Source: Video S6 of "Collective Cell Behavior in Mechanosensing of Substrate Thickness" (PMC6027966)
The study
The authors grow human osteosarcoma MG63 cells on soft (1 kPa) fibronectin-coated polyacrylamide hydrogels bonded to rigid glass, vary the gel thickness, and test how single cells and colonies respond to the glass beneath and how they deform the gel.

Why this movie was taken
It follows colonies and the gel surface around them together. Left column: thin gel (about 20 µm); right column: thick gel (about 200 µm). Top row: phase contrast of the cells. Bottom row: same fields in fluorescence, showing 0.5 µm red-fluorescent marker beads embedded in the gel (displayed in grey); bead movement reports gel deformation. Red arrows were added by the authors to point out places in the bead images. Widefield, 10x objective, depth of field about 8 µm. No drug treatment is indicated. The printed clock runs from 0 h (2 days after plating) to 94 h; the methods give one image every 18 min. Scale bar 100 µm.

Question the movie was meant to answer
How do the colony, its edge and the beads beneath and around it change over time, and does this differ between thin and thick gels?

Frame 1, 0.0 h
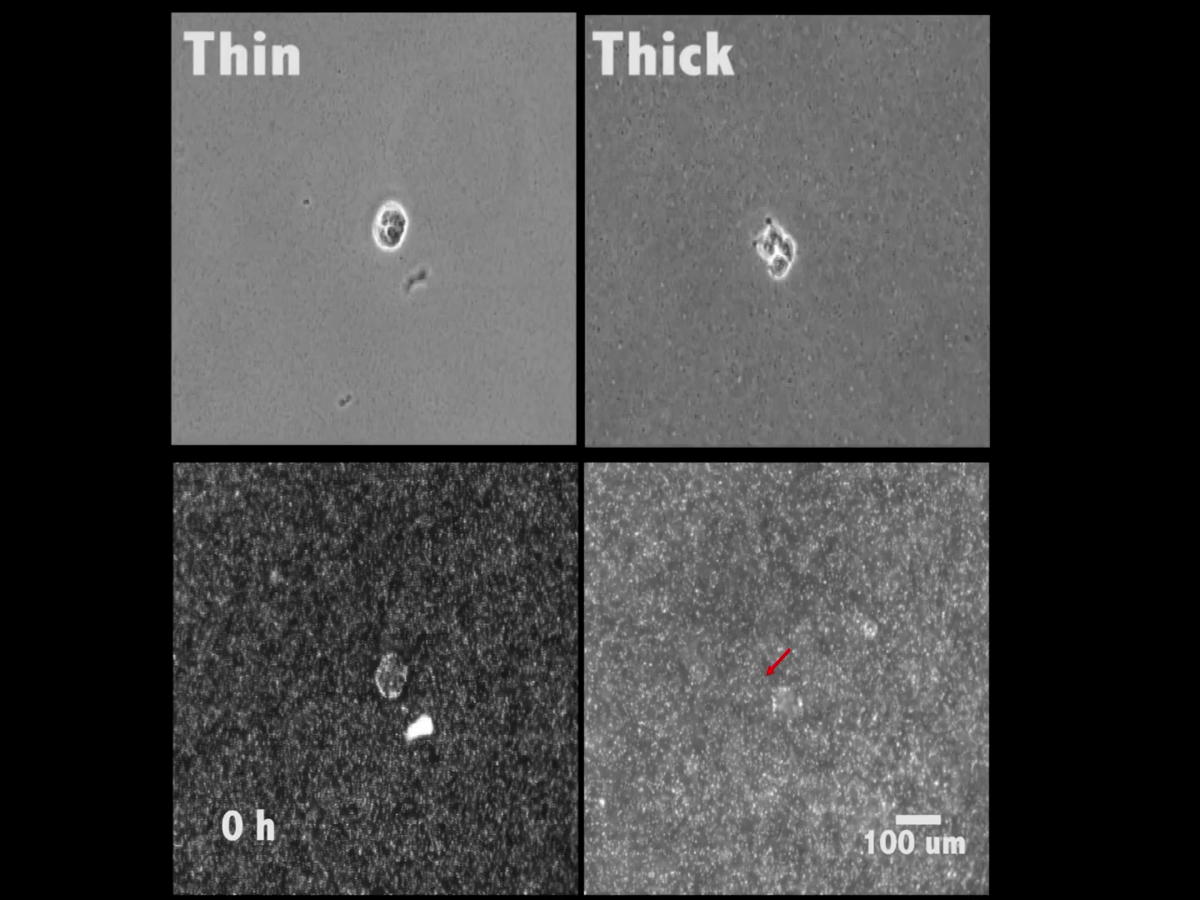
MG63 osteosarcoma cells hold the gel through integrins bound to fibronectin and pull on it with actomyosin, while cell-cell adhesions let neighbours in a colony pool that pull. A 1 kPa gel yields easily, but where it is only about 20 µm deep the bonded glass limits its shear, so the same traction should meet more resistance than on about 200 µm. In bone marrow stromal cells, thicker gels were deformed more and thinner gels allowed more spreading (PMC11444768). The experiment asks whether a growing colony feels that difference, with the embedded beads reporting how far the gel gives way.

Two days after plating, each gel carries one small colony of probably a few cells, roughly 100-140 µm long. The thin-gel cells are packed into a smooth oval with a strong phase halo, so they stand tall and have spread little, as expected on soft gel. The thick-gel cluster is also compact, but more irregular, with individual cells bulging from its edge. Neither shows broad lamellae or cells leaving.

The beads look fairly even except for a brighter patch at each colony, which could be beads already gathered by two days of pulling, or cell autofluorescence. One frame cannot reveal displacement, so this is only a baseline. One caution affects the thick gel: the same bead recording, at another enlargement, is shown beneath a different colony in the paper's Video S3, so these beads may not lie under the cells shown here. The printed distances are therefore also uncertain by about a third.

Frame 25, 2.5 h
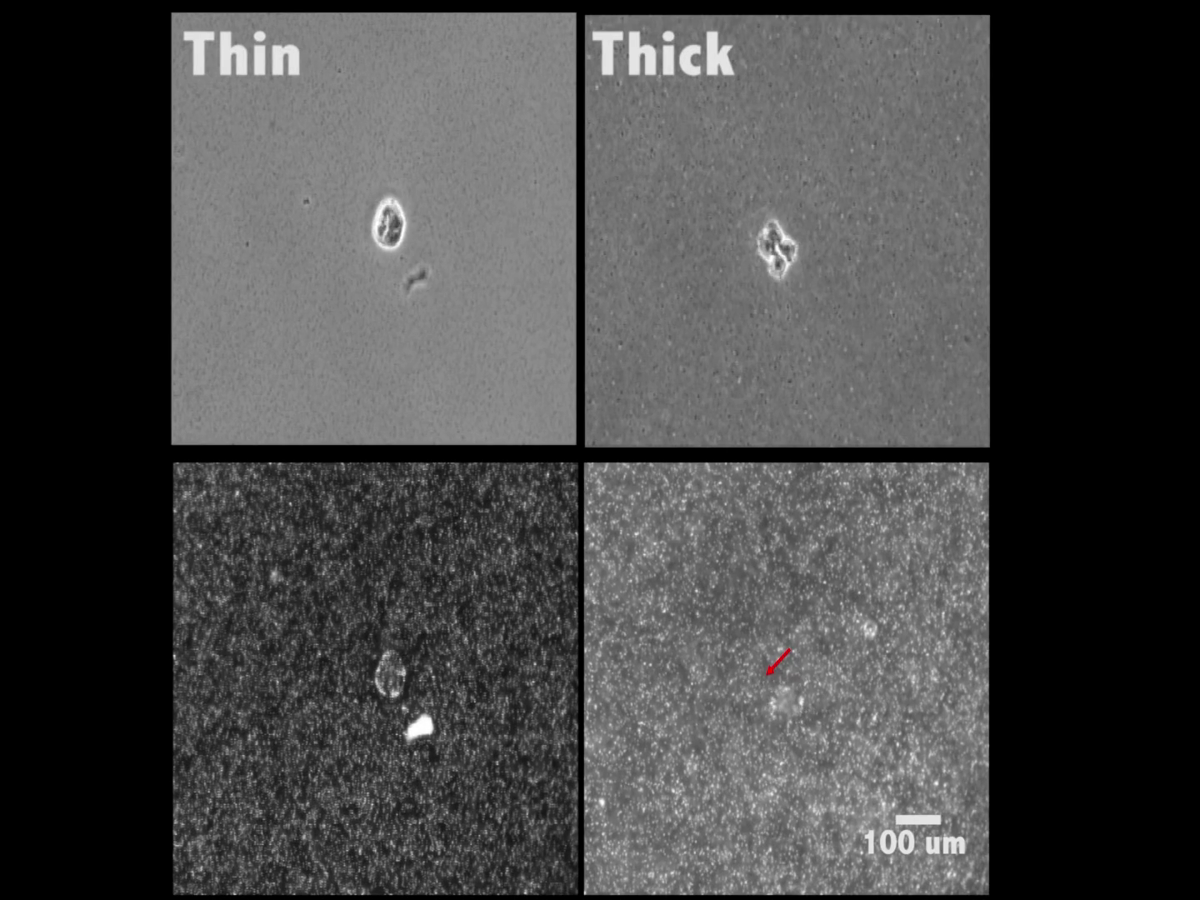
Both colonies are rearranging internally without spreading or travelling. Over 2.5 h the thin-gel cells stay packed and the oval becomes slightly narrower and longer, still with a bright phase halo, so they remain tall. The thick-gel cells shift against one another, changing the bulges along the edge while the cluster keeps its place and overall size. Cell-cell adhesion and cortical tension probably hold both groups together as their actomyosin remodels, with the soft gel offering too little resistance for broad lamellae. No cell leaves either colony.

The surrounding beads show no clear, sustained displacement on either gel, even near the arrow on the thick one. This does not mean the cells exert no traction: steady pulling would leave the beads held in place, and small shifts could go unseen at this magnification. The fluorescence at the thin-gel colony follows its changing outline, favouring cell-associated signal or beads directly beneath it. A thickness effect is not yet evident.

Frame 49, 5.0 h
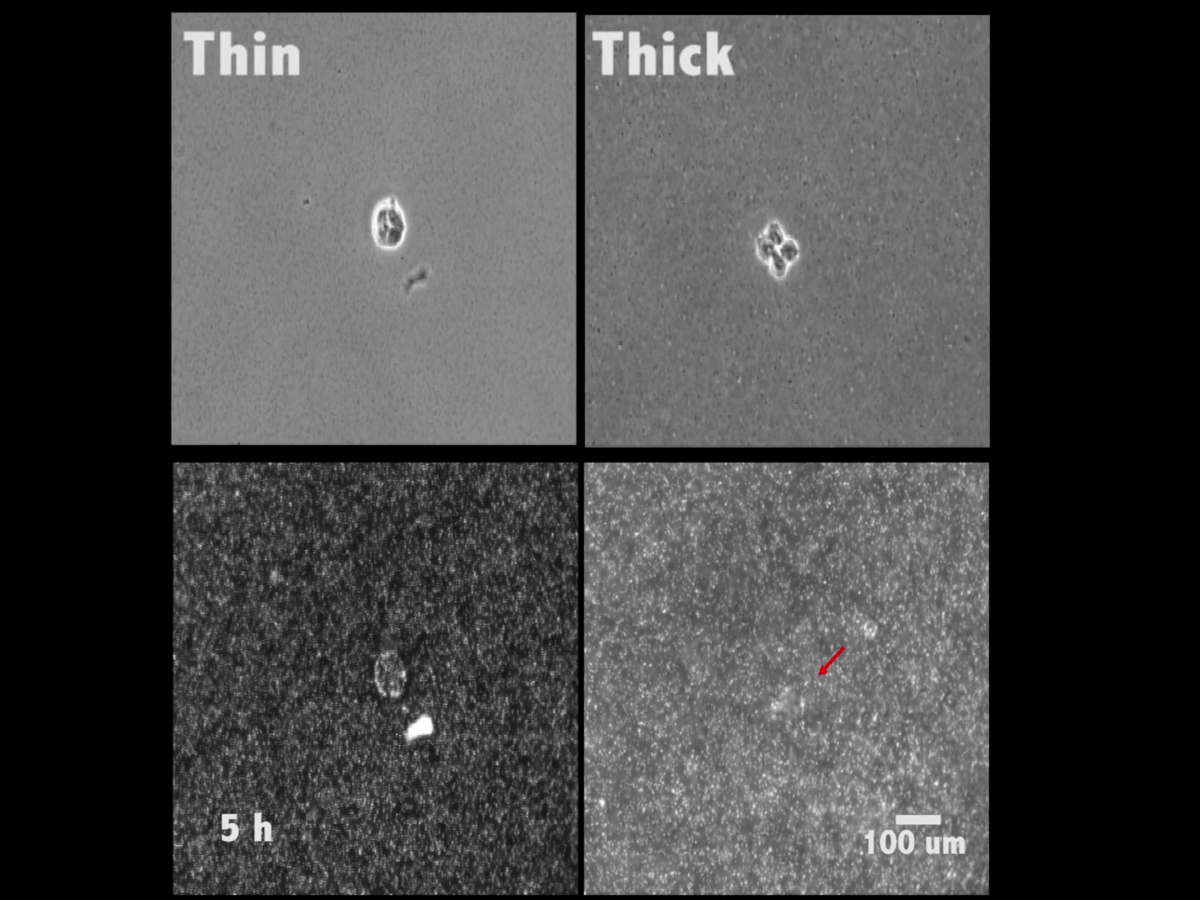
Both colonies keep reshaping at their edges while staying cohesive and in place, so neither gel has yet prompted spreading. On the thick gel, the cells become more distinct as about four rounded lobes around a shared centre. Cortical tension is probably rounding each cell while cell-cell adhesions hold them together. On the thin gel the cells remain a tall, haloed oval, but the end farthest from the debris becomes blunter and gains a small projection late in the interval. This could be a bleb, a short-lived protrusion or one cell shifting upward; it has not become a lamella.

The bright patch in the thick-gel bead field becomes more diffuse, perhaps from local pulling on the surface, although a slight focus change could do the same. Because I cannot be sure that these beads lie under the cells shown, I do not match the patch to their lobes. The authors' arrow moves to the patch's other flank, perhaps marking a new site of traction, but the beads around it have moved by no more than about 0.3 µm since the start. The thin-gel beads beyond the colony also stay put. Any pull is therefore either weak or so steady that it adds no new displacement.

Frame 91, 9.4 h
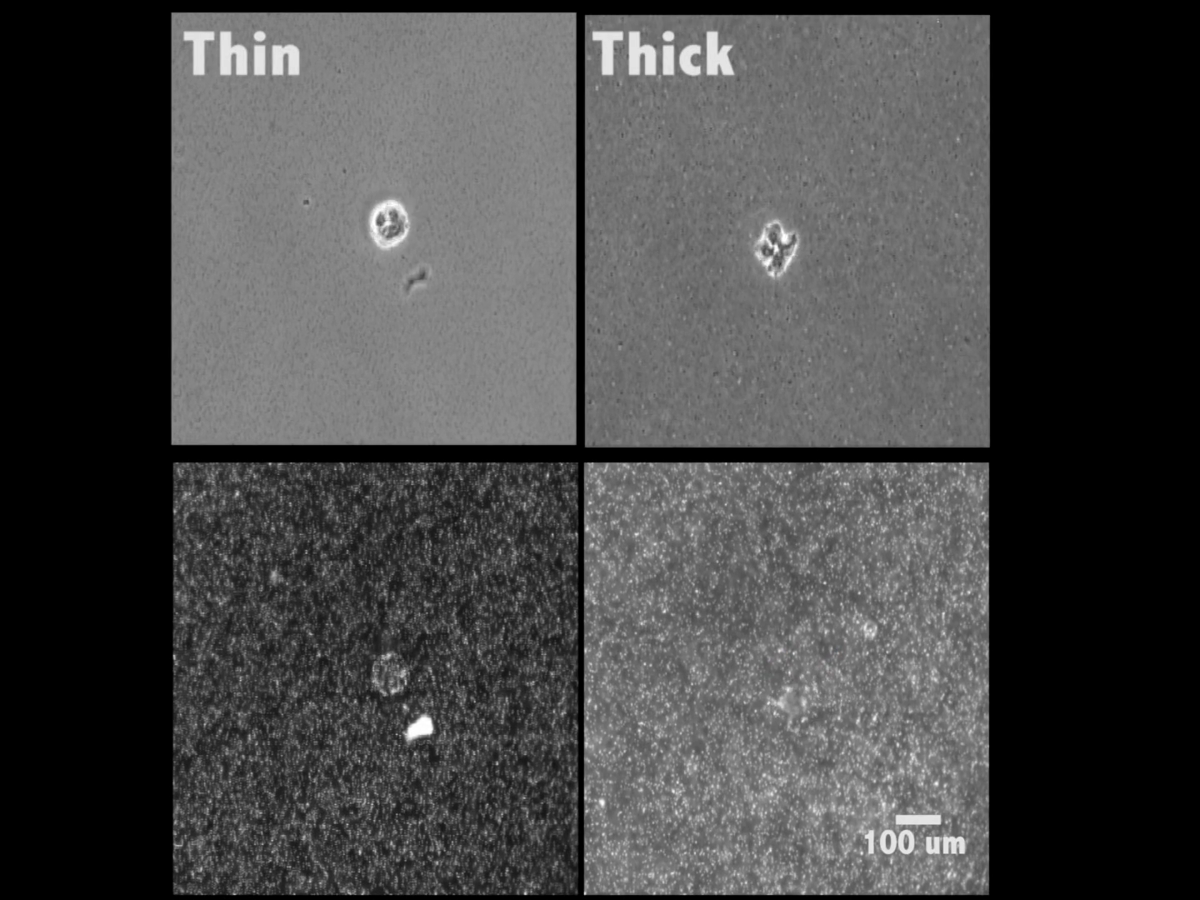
A colony on the thick gel is starting to draw the gel inward, while the thin gel still holds. From about 5.5 h the thick-gel beads converge on the bright patch, and by 9.4 h those within 50-100 µm of it have moved roughly 2 µm toward it. The shift fades with distance over about 150-200 µm. Actomyosin pull transmitted through fibronectin adhesions into an easily sheared gel would produce such a centred field, although I cannot be sure that the cells shown are the ones pulling. The thin-gel beads outside the colony do not move.

The thin-gel colony meanwhile rounds up as a unit. Its oval becomes shorter and broader and is nearly circular by 9.4 h, still with a strong halo, so the cells remain tall. The small projection at its end is gone, so it was a transient protrusion or cell shift. Cell-cell adhesion and cortical tension probably act here like surface tension as cells exchange positions.

The thick-gel cells lose their regular four-lobed arrangement: the lobes crowd together and one flank becomes angular and notched, while the cluster stays in place. These cells may be rearranging with less even tension along their edge, but one colony per gel cannot tie that to thickness.

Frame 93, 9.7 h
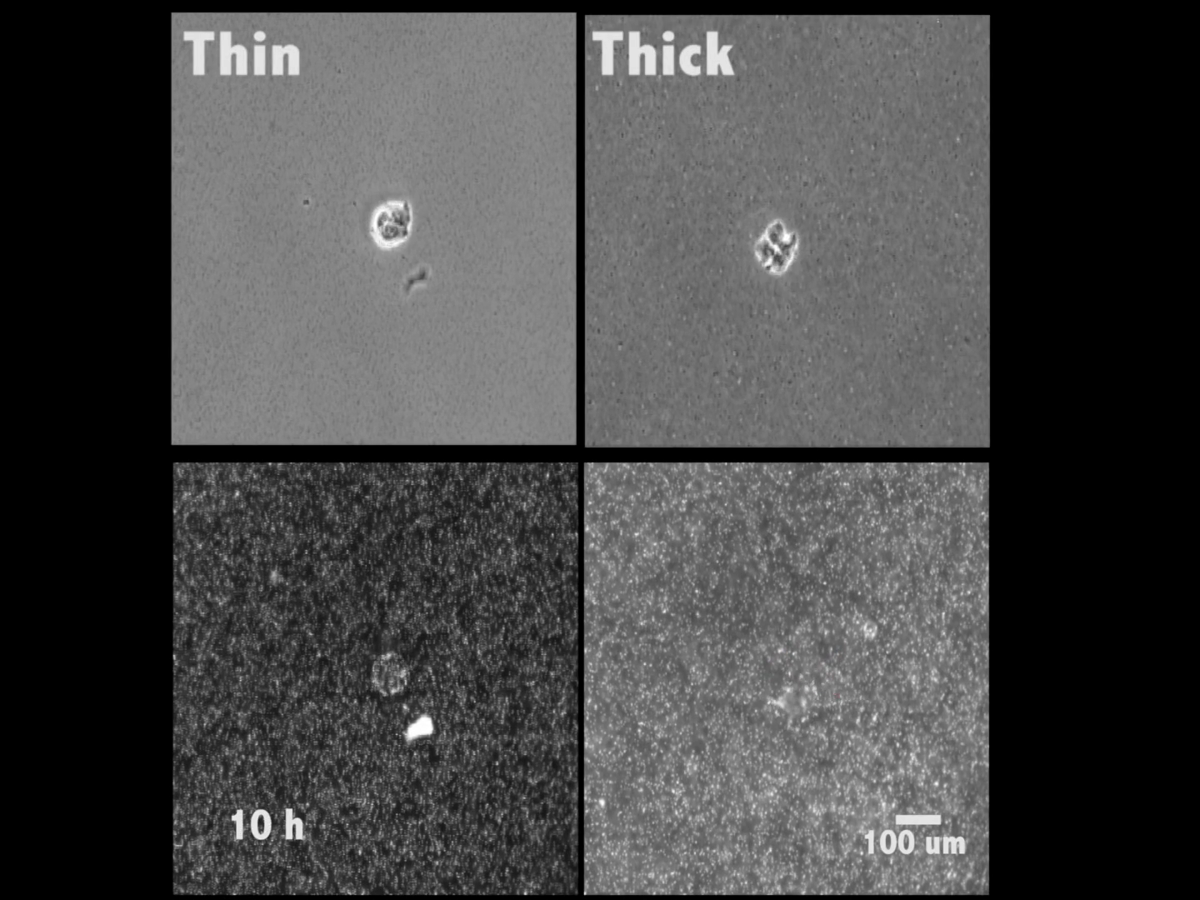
The thin-gel colony is losing the even, rounded edge it had just gained. On the flank away from the debris and toward the thick-gel side, the outline squares into a corner and the halo breaks up, while the rest stays smooth and bright. One cell there is probably bulging outward or flattening slightly, so tension along the edge is no longer uniform. One short interval cannot distinguish this from another brief bleb, and no lamella extends over the gel.

The thick-gel cells have largely closed the notch in their edge and form a more compact oval. Their angular shape was therefore a passing rearrangement, not lasting loss of edge tension.

The bead pattern stays put on both gels. The round fluorescent patch under the thin-gel colony does not visibly follow the new corner, which slightly weakens my cell-associated reading and leaves beads at the basal contact plausible.

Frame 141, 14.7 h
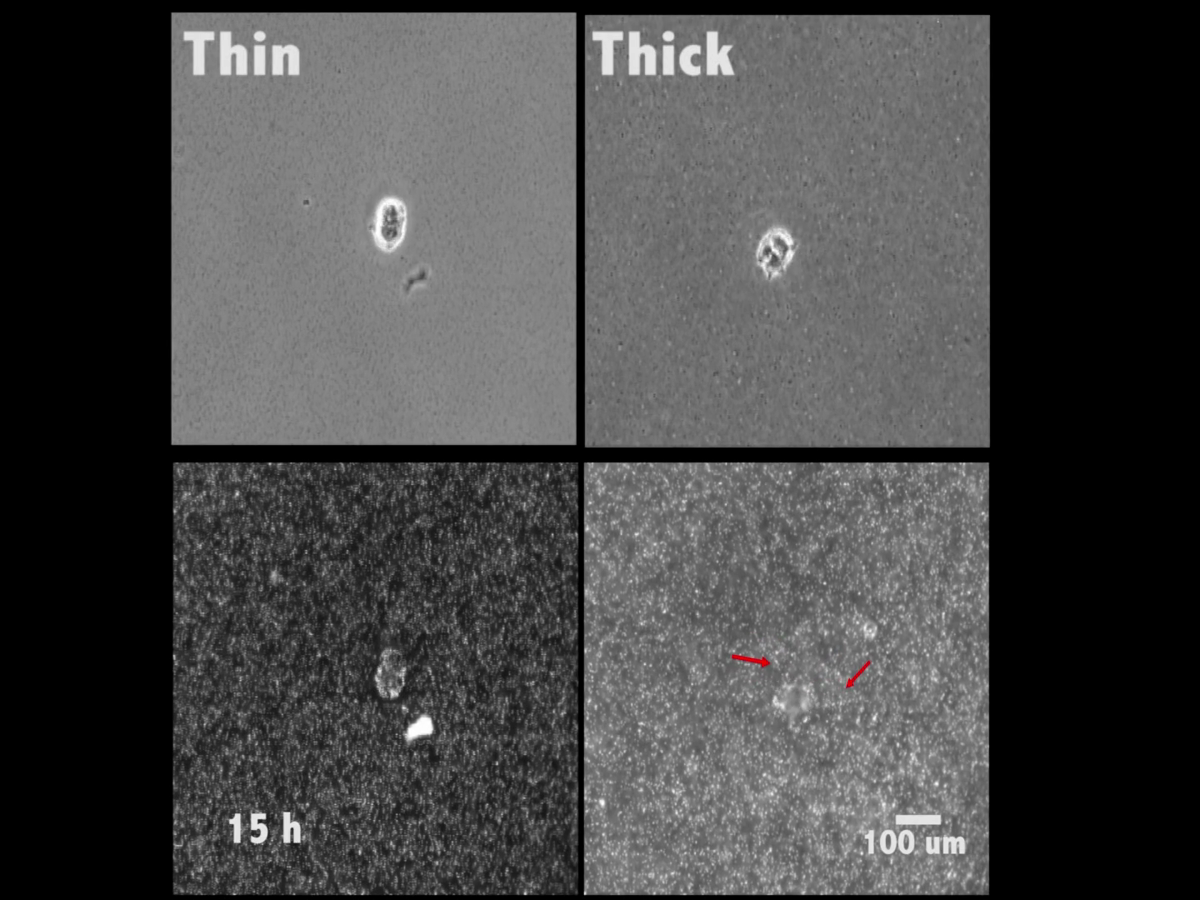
The thin-gel colony is pulling its edge smooth again and begins to pull on its gel. The squared corner first gives way to a tapered end by about 11 to 12 h, then the flanks draw in and the cells settle into a narrow, strongly haloed oval. The corner was therefore a passing bulge, and probably cortical tension and cell-cell adhesion re-formed the edge as cells changed neighbours. From about 13 h the beads just outside the colony move inward, by up to about 1 µm at its edge and much less beyond 50 µm. The fluorescent patch brightens at the same time, as beads gathered under a contracting colony would, though cell signal is not excluded.

The thick-gel cells stay as a lobed cluster for most of the interval, then become rounder and more compact, with small irregular projections on one edge. The authors' arrows now mark several sites up to about 100 µm from the bright patch in the thick-gel bead field and none on the thin gel. The beads there are drawn inward by about 3 µm, several times farther than on the thin gel at the same distance, as expected if deeper gel shears more easily. Neither colony has spread or shed a cell.

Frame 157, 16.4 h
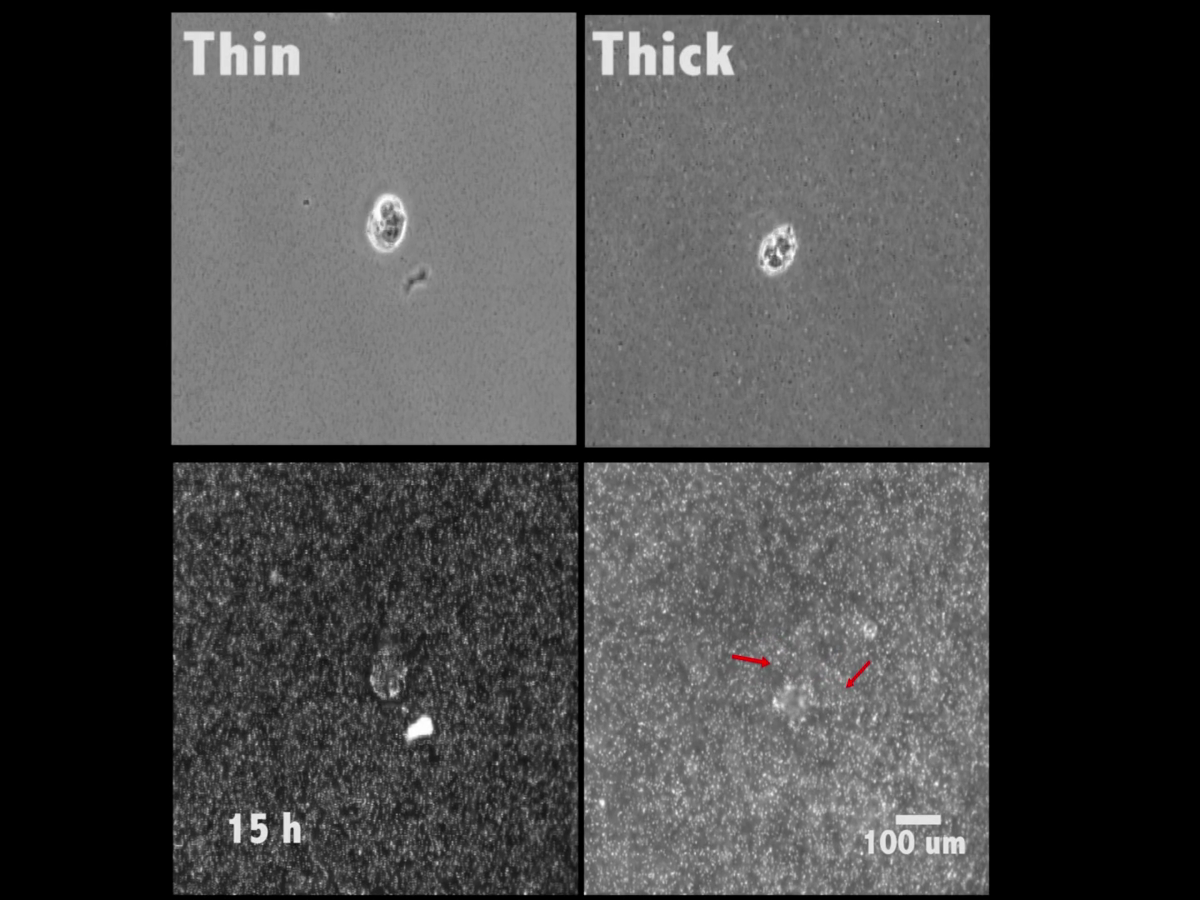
The thin-gel colony pushes out a small protrusion, then takes it back into a broader body while easing its pull on the gel. A tiny bump on the flank facing away from the debris grows until about 15.5 h. By 15.8 h the edge has closed around it, and by 16.4 h the colony is a wider, smooth oval, still strongly haloed. Single blebs in other cells usually retract within minutes, so a bump lasting about an hour is more likely a bulging cell or a sustained protrusion, although repeated blebbing between frames could look similar.

The beads just outside the thin-gel colony recoil outward by about half a micrometre, undoing much of their recent inward shift, and the fluorescent patch widens and dims. Both changes fit contraction relaxing as the cells broaden, and favour beads gathered by traction as a source of the patch.

The thick-gel cells lose their small edge projections and tighten into a narrower oval with one pointed end, perhaps where a single cell pulls outward. In the thick-gel bead field the inward displacement is held or slightly deepened near the patch, so the pull there does not relax.

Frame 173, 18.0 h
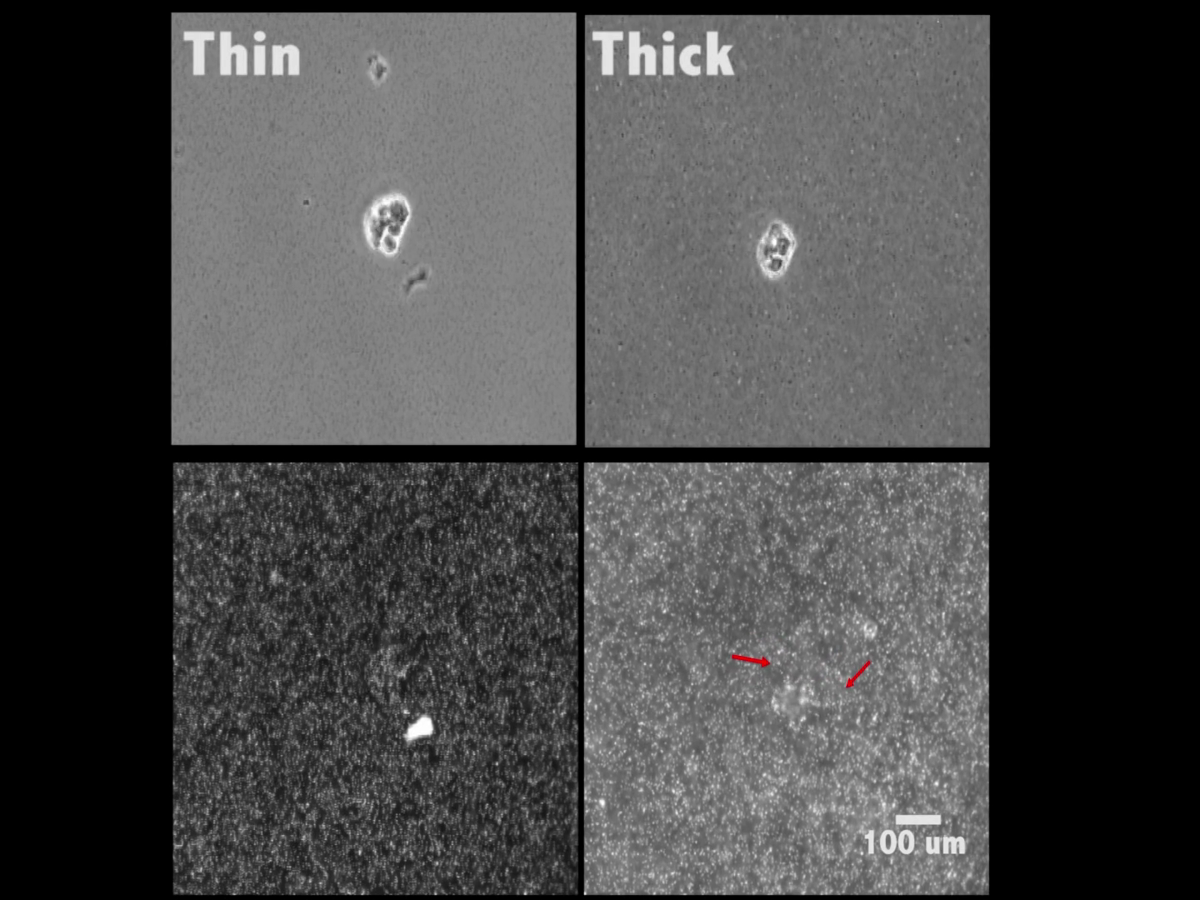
The thin-gel colony is rearranging again and letting its gel recoil. By 17.2 h one end tapers to a point, and by 18.0 h the colony is broader, with one flank drawn in and a rounded cell standing out at the end nearest the debris. Cells are probably changing neighbours faster than shared edge tension can smooth the outline. The nearby beads relax outward to, or slightly past, where they lay at 0 h, so the gel was probably already a little contracted when imaging began. The fluorescent patch nearly fades as this happens, which suggests that much of it was beads gathered by traction. The strong halo persists, so the cells have not flattened.

A small body, probably a single cell, enters this field and moves about 100 µm toward the colony. Its consistent direction suggests migration, but most of the advance comes between 17.2 and 17.5 h, so a loosely attached cell slipping or drifting is possible. Attraction to the colony is only a guess.

The thick-gel cells withdraw their point into a longer oval. The thick-gel beads stay displaced inward by about 3 µm, so this relaxation is limited to the thin gel.

